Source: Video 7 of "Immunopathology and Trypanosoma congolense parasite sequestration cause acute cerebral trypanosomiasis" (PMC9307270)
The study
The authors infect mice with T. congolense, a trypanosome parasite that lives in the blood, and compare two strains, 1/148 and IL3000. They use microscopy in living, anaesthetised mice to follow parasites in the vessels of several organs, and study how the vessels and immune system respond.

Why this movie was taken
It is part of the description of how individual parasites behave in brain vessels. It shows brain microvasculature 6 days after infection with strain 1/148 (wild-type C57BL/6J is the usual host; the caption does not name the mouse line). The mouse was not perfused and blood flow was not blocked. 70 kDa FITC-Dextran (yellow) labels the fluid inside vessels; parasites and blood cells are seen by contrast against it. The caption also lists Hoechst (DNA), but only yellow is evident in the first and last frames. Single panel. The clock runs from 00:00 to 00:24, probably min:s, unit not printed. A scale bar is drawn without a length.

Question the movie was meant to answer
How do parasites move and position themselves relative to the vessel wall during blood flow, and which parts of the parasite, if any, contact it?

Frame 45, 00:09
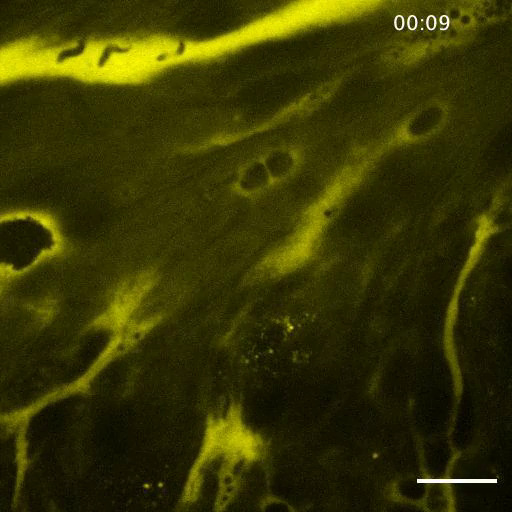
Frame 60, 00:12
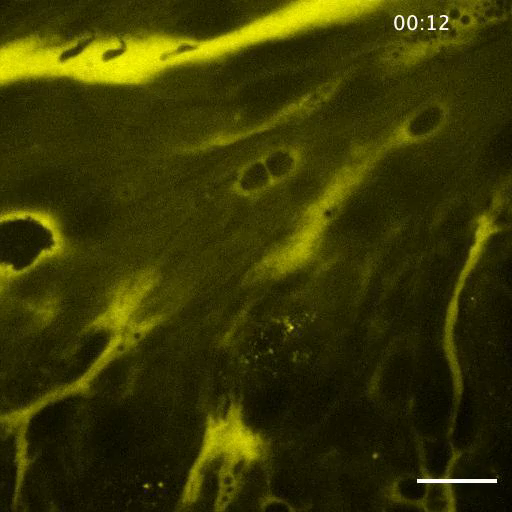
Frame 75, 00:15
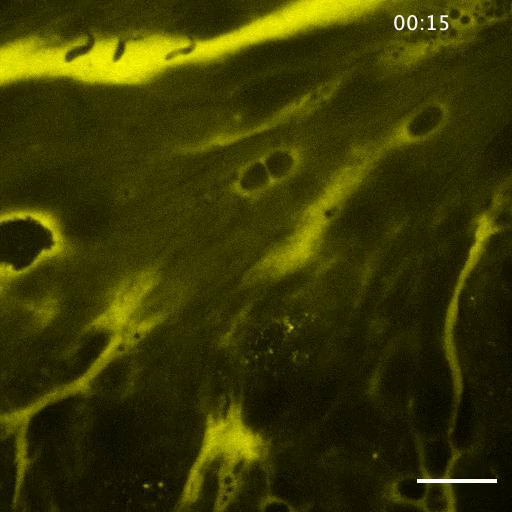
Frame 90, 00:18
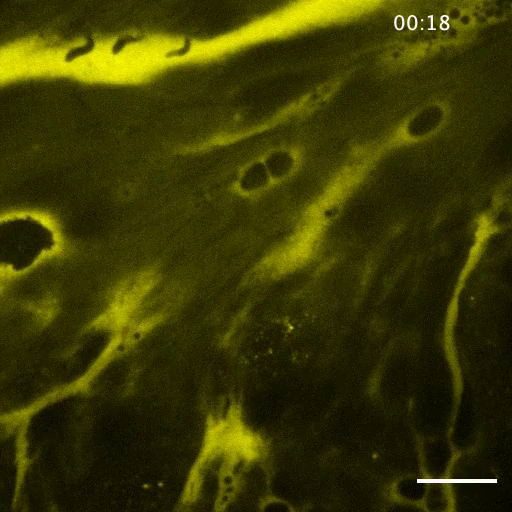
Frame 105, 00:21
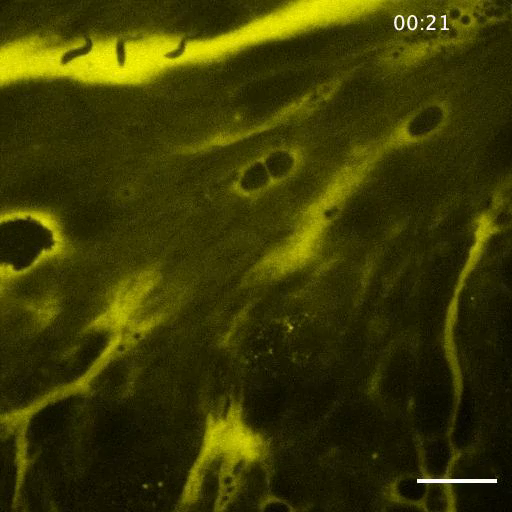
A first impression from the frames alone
First parasite's wall end creeps upstream and then slips back without the cell being lost. Seen: the thin end meets the wall progressively farther upstream between about 00:05 and 00:15, with the thick body following later, and by 00:24 part of this advance is given back. The vessel wall does not shift in the plane. Established: T. congolense has flagellum-led motility and is known to contact endothelium with its flagellum. Inference: the contact may peel and re-adhere along the flagellum, giving stepwise crawling against flow with reversible slip, instead of a fixed anchor. A fixed tip outside the focal plane with a bending visible body could look the same.

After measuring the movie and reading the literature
Tethered parasite shifts upstream, then swings back
In one movie, a blood parasite held to a brain vessel wall by its thin end shifts against the flow for a few seconds and swings most of the way back, which fits bending on a tether better than crawling along the wall.

The test that would settle this finding, a three-dimensional track of the true flagellar tip, cannot be run here: the tip fades into a blurred wall, the file holds only 25 distinct images at about one per second, and flow after 4 s has no tracer.

The movie shows three trypanosomes at the upper wall of a wide brain vessel. A large blood cell passing right to left at the start sets the flow direction. The claim is that the downstream-most parasite creeps upstream along the wall by its thin end and then slips back.

Something real moves. In the claimed cell, the place where the body crosses the wall zone stays near 82-83 px from 6 to 9 s at the deepest usable row, steps to 92-93 px at 11-13 s and is back at 85 px by 24 s. Two of the three parasites show such an excursion and return; the second does not. The return is most of the way: relative to 6-8 s, every row keeps 1.6-4.0 px upstream. It is one step rather than a creep, and the blunt end moves first, so the described order is not confirmed.

Several measurements weigh against crawling. The step passes from wall to lumen over about three seconds in two of three cells, the direction in which trypanosome bends normally travel. The blunt end's advance follows shortening of the in-focus body closely (steps -0.85) and hardly follows the crossing at the deepest row (steps 0.13), although length and blunt end share one end. The best reading is therefore a tethered cell that bends, foreshortens and swings. Against it stand the small upstream remainder, the second cell, and the 8-10 px step itself, which body shortening does not account for. A brief real tip shift is not excluded.

Depth or vessel shape changes through the movie but does not reverse with the cell. Flow may swing the cells, yet the synchrony of parasites 1 and 3 rests on the final slip.

No other opened movie resolves a single tethered cell. The source paper uses this movie for distal-flagellum attachment, describes sequestered cells moving while attached at one spot, and names a class whose attachment point shifts. Its figures viewed contain no contact tracks. Anchored and crawling trypanosomes on vessel walls are described in zebrafish. What remains new is one small excursion with untested cause.

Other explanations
1. Peel-and-re-adhere crawling with slip (about 12%). FOR: an 8-10 px upstream excursion in 1 of 1 claimed cell, 2 of 3 cells; small net upstream remainder. AGAINST: one excursion, no ratchet; the blunt end moves before the crossing and with shortening. Untested: tip position.

2. Focus or depth change alone (about 12%; likely contributes). FOR: depth proxies change through the movie; lumen width correlates 0.72 with blunt-end position to 17 s; shortening with thickening fits part of the cell leaving the plane; parasite 3 first appears as separate dark spots. AGAINST: the proxies do not reverse at 20-24 s when the cell does (correlation -0.88).

3. Flow change swings passive tethered cells (about 11% alone). FOR: blunt ends of parasites 1 and 3 correlate 0.90 (0.93 detrended), and at 20-24 s 2 of 3 blunt ends go downstream while the third extends into the lumen. AGAINST: step correlation 0.65 has circular-shift p=0.05 and falls to 0.08 without the last slip; after the 11 s step parasite 3's crossing moves downstream steadily, whereas parasite 1's stays upstream until 20 s. Untested: flow after 4 s.

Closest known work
Nearest: PMC6759355 (passages read). T. carassii in zebrafish anchors to the caudal vein by its posterior end with the rest of the cell free to move, and also crawls along the vessel wall with the whole cell body. Same: live trypanosome tethered to, or crawling on, a vessel wall. Differs: species, host, end attached, high-speed video. Left as new: only that one T. congolense cell (2 of 3 in the vessel) has a wall crossing that shifts upstream and mostly returns; the mechanism is untested.

PMC11865532 (passages read): T. congolense 1/148 and IL3000 adhere to bovine endothelium under flow, flagellum tip close to the cell; detachment counts, no contact tracking in the passages read. It cites Hemphill and Ross 1995 on flagellum-mediated adhesion (not opened).

PMC4752354 (passages read): slow stiff waveform; waves run from flagellar tip to posterior; adherence by the flagellum called well described. Differs: free-swimming cells.

PMC9307270 (source, opened): names a shifting-attachment class.

PMC9826329 (abstract only): new-flagellum tip attachment within the parasite, not to endothelium.

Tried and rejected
Lateral drift as cause: excluded (0.1 px or less). My first close-ups cut off the upper wall and were redone (then 3). Simple thresholding near the wall was confused by other cells and blurred wall, so rows were tracked against a temporal background with empty-wall controls. Rows y=30-34 dropped: contrast overlaps the empty-wall control at some times. Early wording 'return is complete' narrowed: against 6-8 s all 12 rows keep +1.6 to +4.0 px. Step order as a shared property of all cells: rejected, parasite 2 has no clear order. Depth drift as sole cause: rejected because it does not reverse. Synchrony of parasites 1 and 3: weak, vanishes without the last slip. Crossing position against body length: little relation (y=36 r=-0.37, steps 0.07; y=42 r=-0.55, steps -0.14), so shortening accounts for the blunt end and not for the crossing step. No usable flow readout after 4 s.

